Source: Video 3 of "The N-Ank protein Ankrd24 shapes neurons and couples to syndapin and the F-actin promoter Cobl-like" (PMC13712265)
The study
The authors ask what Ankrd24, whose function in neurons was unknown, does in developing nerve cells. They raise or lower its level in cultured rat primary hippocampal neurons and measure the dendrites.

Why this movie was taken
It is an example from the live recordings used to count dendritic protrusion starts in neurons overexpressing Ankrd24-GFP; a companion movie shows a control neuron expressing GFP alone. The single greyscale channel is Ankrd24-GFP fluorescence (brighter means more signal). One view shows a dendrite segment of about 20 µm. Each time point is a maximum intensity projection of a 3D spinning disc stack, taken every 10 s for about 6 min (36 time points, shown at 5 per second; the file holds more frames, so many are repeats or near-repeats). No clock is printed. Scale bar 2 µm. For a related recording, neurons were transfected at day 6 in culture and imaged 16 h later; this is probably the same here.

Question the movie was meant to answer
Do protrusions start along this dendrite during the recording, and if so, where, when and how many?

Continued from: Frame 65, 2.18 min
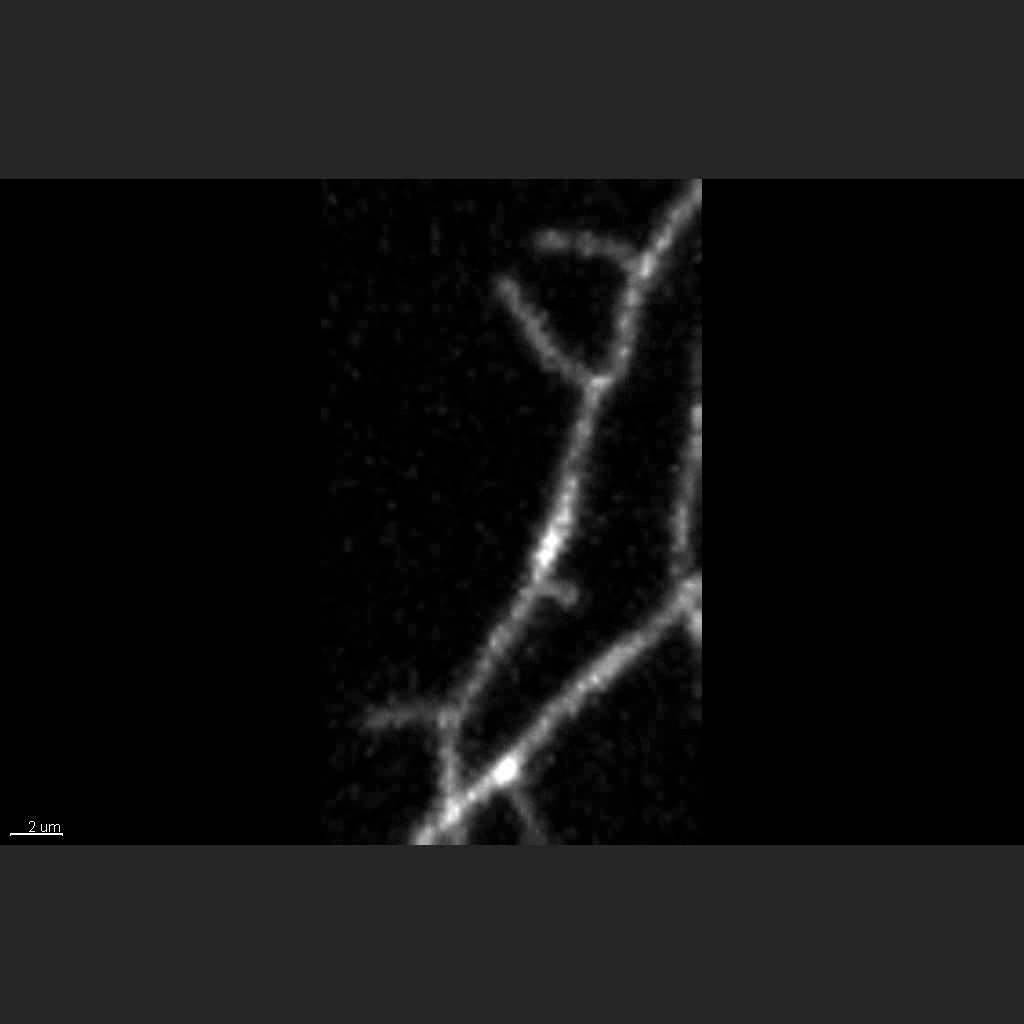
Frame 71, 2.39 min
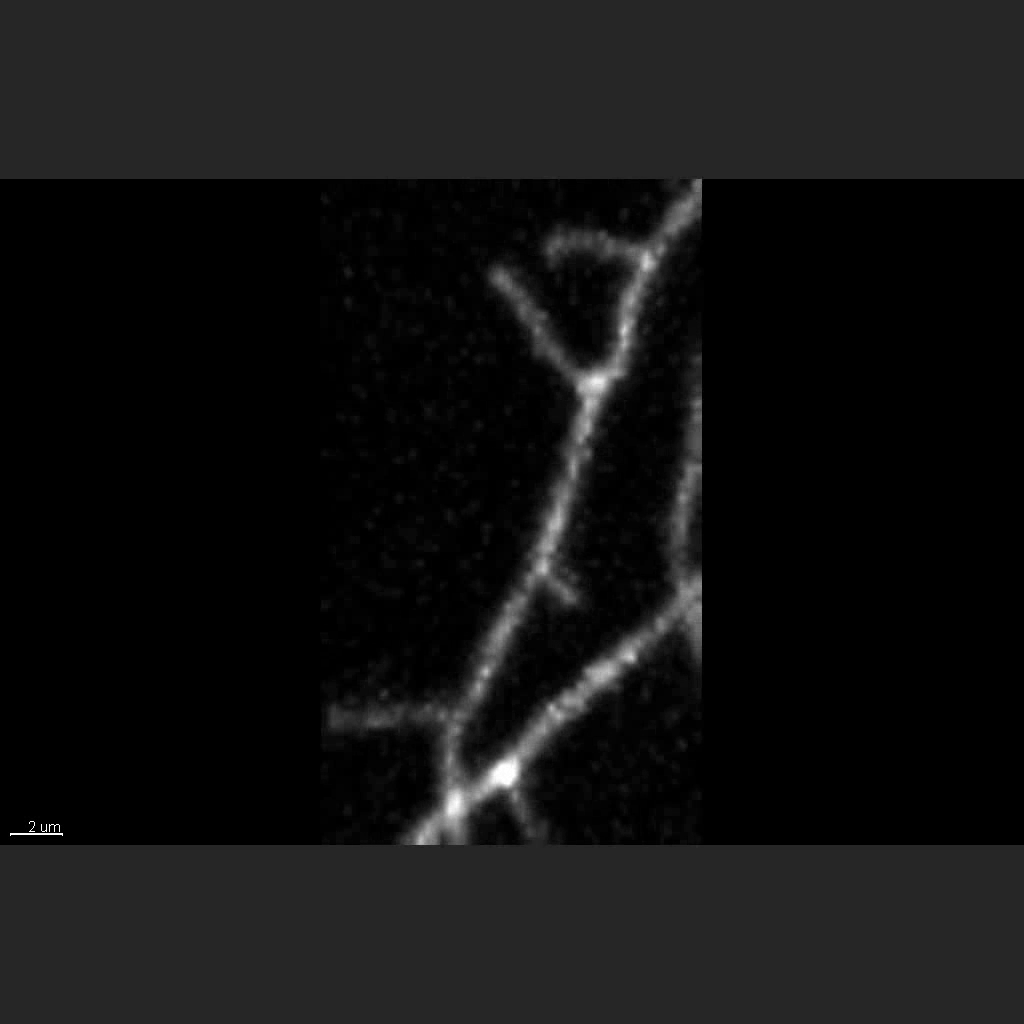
The dendrite keeps extending its second new protrusion. After its earlier slowing it lengthens steadily from about 3 to almost 5 µm, staying nearly straight. It now reaches the edge of the imaged field, so this is a minimum and later growth can't be measured. Net growth is about 0.05 µm/s if images are 10 s apart and about 0.13 µm/s by the label times; both still fit actin-driven filopodial extension, and its base still gains no conspicuous Ankrd24-GFP.

The Ankrd24-rich patch beyond the stubby protrusion is gone by 2.25 min, one image after it was brightest, as signal rises about 6 µm farther along, at the base of the first new protrusion, where it compacts by 2.32 min and then softens. If this is one packet, it moved about 0.6 µm/s at 10 s per image, or 1.6 µm/s by the label times. Kinesin particles in hippocampal dendrites of similar age reach about 1.5 µm/s [PMC3782429], so a microtubule motor could do either, with a pause at the branch point; redistribution of cytoplasm could look similar. That protrusion barely lengthens in response.

The longer baseline protrusion bends its tip again, while the stubby one straightens without clear net growth. Nothing new starts; the count remains two.

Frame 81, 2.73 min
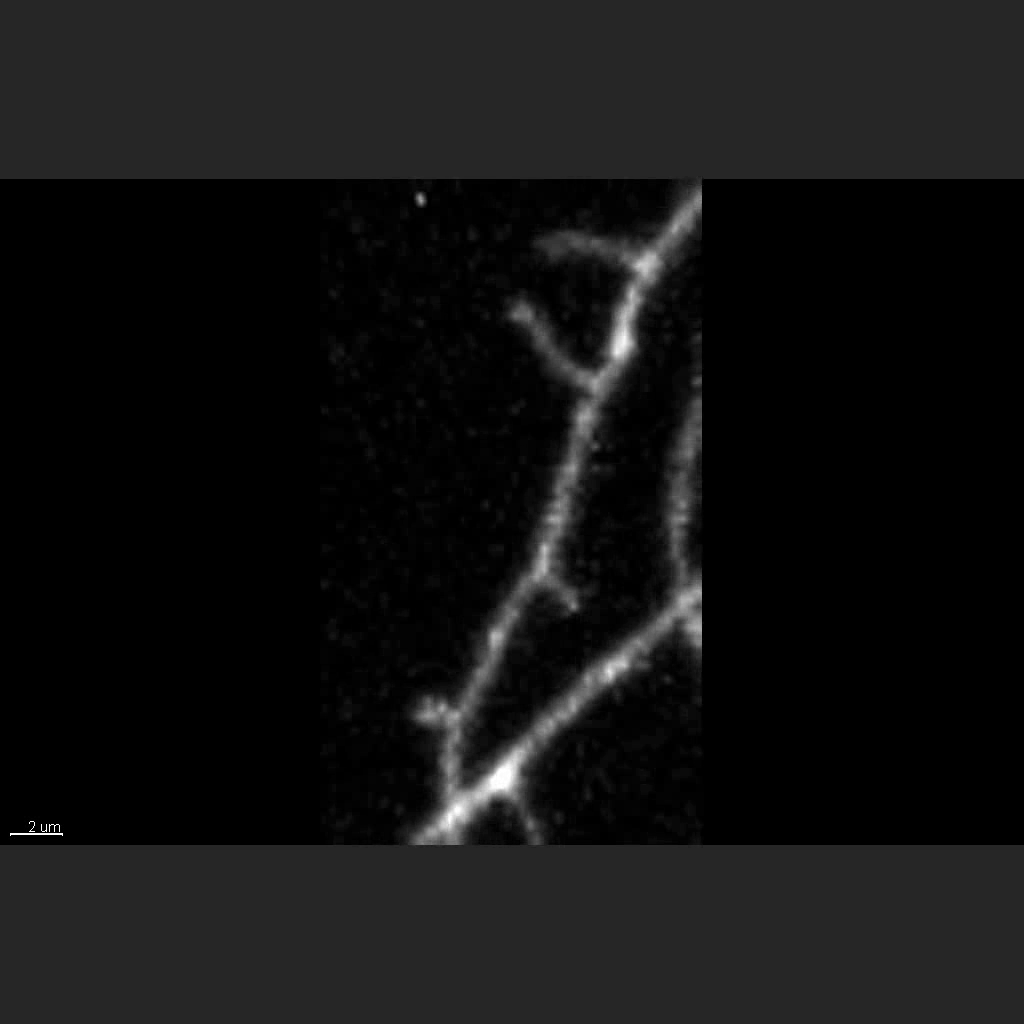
The dendrite abruptly withdraws most of its second new protrusion. The process still reaches the field edge at 2.56 min and begins to shorten by 2.62 min. It then collapses from about 4 µm to a 1.5 µm stub between consecutive views, at 0.25 µm/s or more if they are one 10 s step apart. Actin retrograde flow in neurons is usually slower, so the tip probably lost its adhesion and recoiled. The thicker, brighter, irregular stub fits material bunching up as it shortens. It was still a start, so the count remains two, but long outgrowth did not make it stable.

The first new protrusion shortens more gradually, from about 5.5 to just over 4 µm, and the shaft kink at its base softens, as expected if tension is easing. The Ankrd24-rich patch there fades as another brightens about 2 µm farther along the shaft by 2.73 min. If it is the same packet, it moved on without feeding the protrusion. The longer baseline protrusion straightens its tip with little length change.

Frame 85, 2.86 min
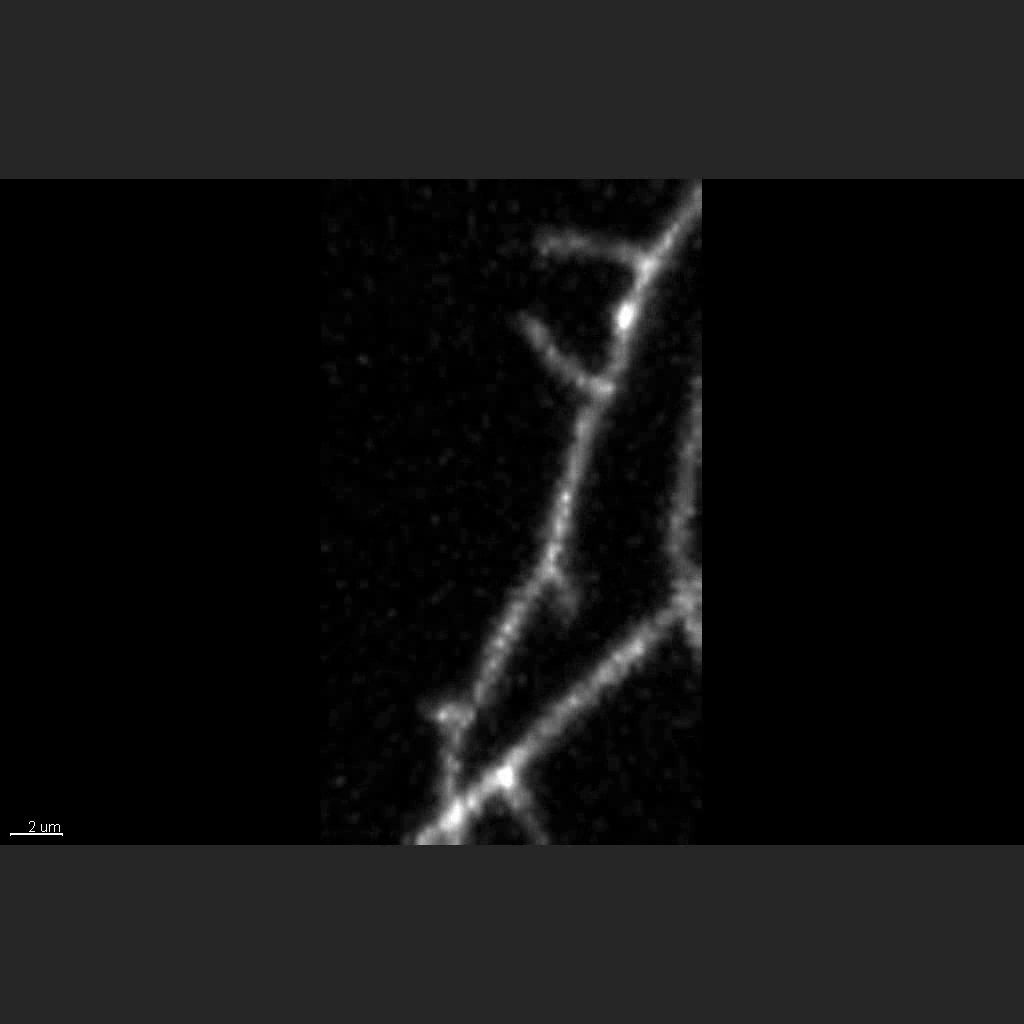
The dendrite almost completely withdraws its second new protrusion, then begins to push out again from the same site. The 1.5 µm stub shrinks to a knob of about 0.5 µm at the shaft bend by 2.80 min, and by 2.86 min a faint tip has brought it back to just over 1 µm. Some actin machinery probably persists there, although relaxation of the bent shaft could add to the apparent regrowth. Because the knob never vanished, this is a continuation, not a new start, and the count remains two.

The Ankrd24-rich patch beyond the first new protrusion moves about 1 µm farther from the junction by 2.80 min, then nearly stops and compacts into a bright bead between the two long protrusions. Paused cargo or a local swelling would both fit. No process grows from it, and neither long protrusion gains length. The stubby protrusion only swings and blurs, its signal dimming.

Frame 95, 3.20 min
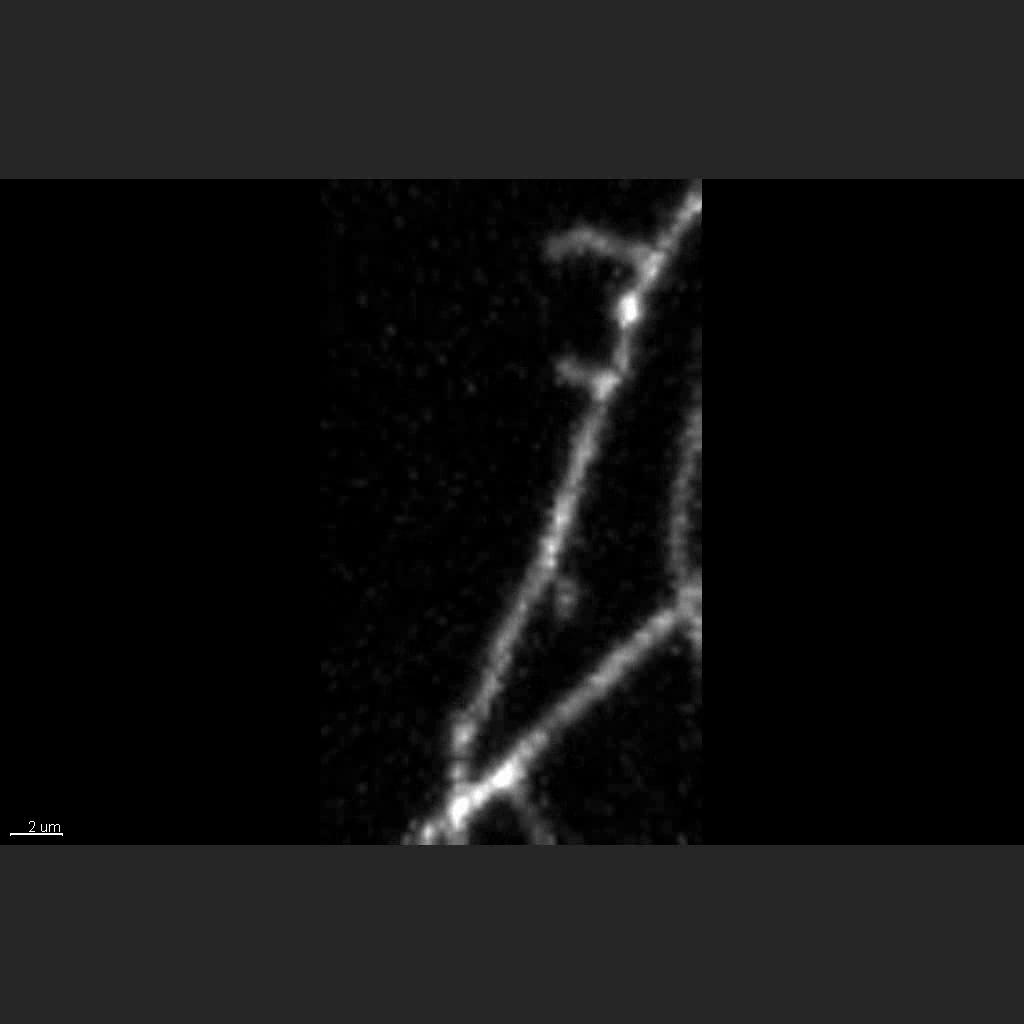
The dendrite is now withdrawing both protrusions it started during the recording. The second one's brief regrowth fails: its tip is still about 1 µm long at 2.93 min but gone by 3.03 min, leaving only a slightly bright spot on the shaft. The shaft bend there then relaxes a little, as expected if the process had been pulling on it and has let go. Most of that bend was already there before the process emerged, however, so tension can explain only a small part of it.

The first new protrusion shortens from just over 4 µm to about 3.5 µm, nearly holds until 3.10 min, then drops to about 2 µm by 3.20 min. The kink at its base flattens almost completely as it shortens, which fits easing tension better. Its base brightens at the same time, perhaps because Ankrd24-GFP and cytoplasm return to the shaft. Net actin disassembly and retrograde flow would explain such retraction without a signal from the neighbour.

The longer baseline protrusion arches but keeps its length, and the nearby Ankrd24-rich bead stays put without any outgrowth. Nothing new starts; the count remains two, neither yet stabilised.

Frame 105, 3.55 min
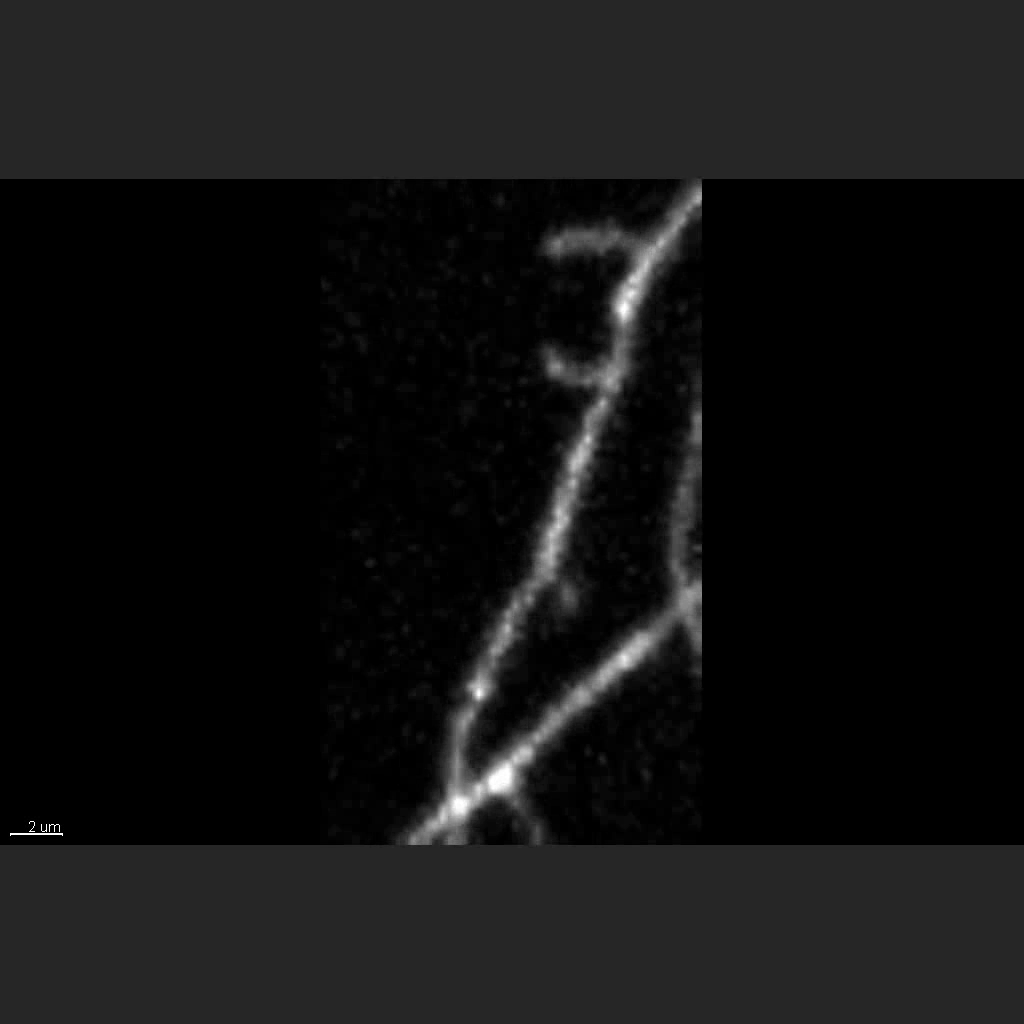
The dendrite re-extends its first new protrusion while its second stays withdrawn. The first remains near 2 µm until 3.27 min, lengthens to almost 3 µm by 3.44 min and then holds, its tip curving back toward the older neighbour. This second recovery after shortening suggests that the retraction never dismantled the site's growth machinery; actin assembly probably overtook retrograde flow again. The bright base fades as the process grows, consistent with Ankrd24-GFP or plain cytoplasm moving out into it.

At the second site nothing regrows. By 3.55 min the shaft there is smooth, and a small Ankrd24-rich bead sits about 1.5 µm farther from the junction. It could be material left by the lost protrusion or unrelated cargo.

The bead between the two long protrusions spreads and dims in place, while the compact spot on the thicker dendrite stays bright; neither produces an outgrowth. The older protrusion flattens its arch without gaining length, and the stubby one dims and ends slightly shorter. The count remains two.

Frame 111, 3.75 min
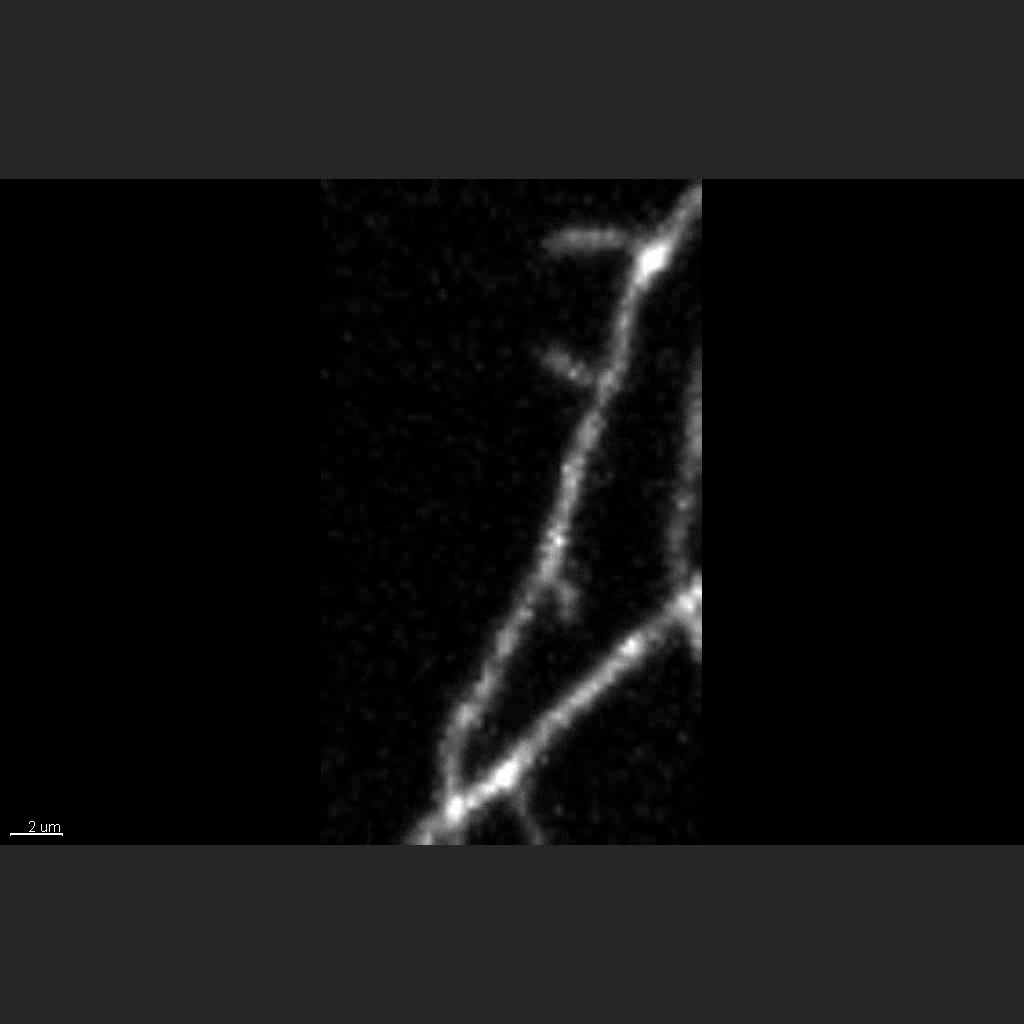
Ankrd24-rich material is moving again inside the shaft, while the dendrite starts no new protrusion. The patch that had spread between the two long protrusions moves about 2 µm away from the junction and compacts into a bright bead at the base of the longer baseline protrusion by 3.75 min. The shaft it left dims, which favours relocation over purely local accumulation. Its earlier stop was therefore probably a pause. Microtubule-based cargo or shifting cytoplasm would both fit, and the branch base may hold material up. The protrusion straightens its tip but gains no length.

The single bead near the second site is replaced by one about 1.5 to 2 µm nearer the junction at 3.61 min, which is either a quick step back or different material. This bead then moves outward again, by almost 1 µm by 3.75 min. It passes where the second protrusion had been, yet nothing regrows there. A fainter patch between the stubby and the first new protrusion has meanwhile been creeping the other way, toward the junction, so material in this shaft moves in both directions.

The first new protrusion uncurls and dims without clear net growth, and the stubby one regains only a little length, within its usual flicker. The count remains two.

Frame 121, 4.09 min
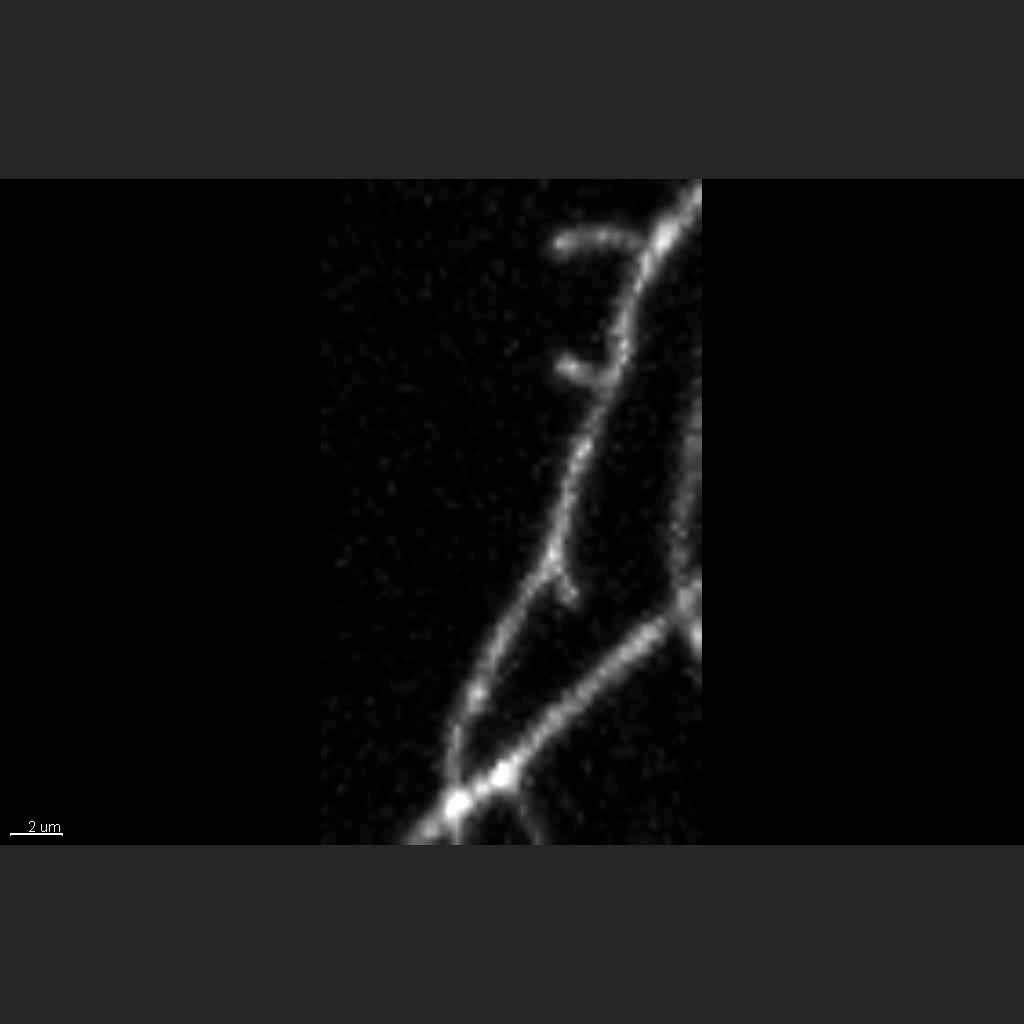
The dendrite is pulling its first new protrusion back again and starts no new one. The first new protrusion shortens from almost 3 to about 2 µm, and by 3.99 min its Ankrd24-GFP is concentrated in a rounded tip on a dimmer stalk. Retrograde flow outpacing actin assembly would shorten it, and the tip could be swollen with cytoplasm or enriched in Ankrd24, as seen earlier on the longer baseline protrusion.

Near the junction, the Ankrd24-rich bead that had turned outward keeps going at a steady creep, from just under 2 to almost 3 µm from the junction, staying compact in every image. That is well below the speed of the earlier fast jumps and could be slowly carried cargo, an organelle such as a mitochondrion, or a travelling swelling. It has now left the second protrusion's old site, and no process rises from the shaft behind it.

The bead at the base of the longer protrusion elongates and shifts about 1 µm past it by 4.09 min, so the branch base at most delayed this material. The protrusion bends and shortens slightly. The stubby one flickers without net growth. The faint process opposite the thin dendrite at the junction stands out a little better here, but it has been there since the first image and is not a start. The count stays at two.

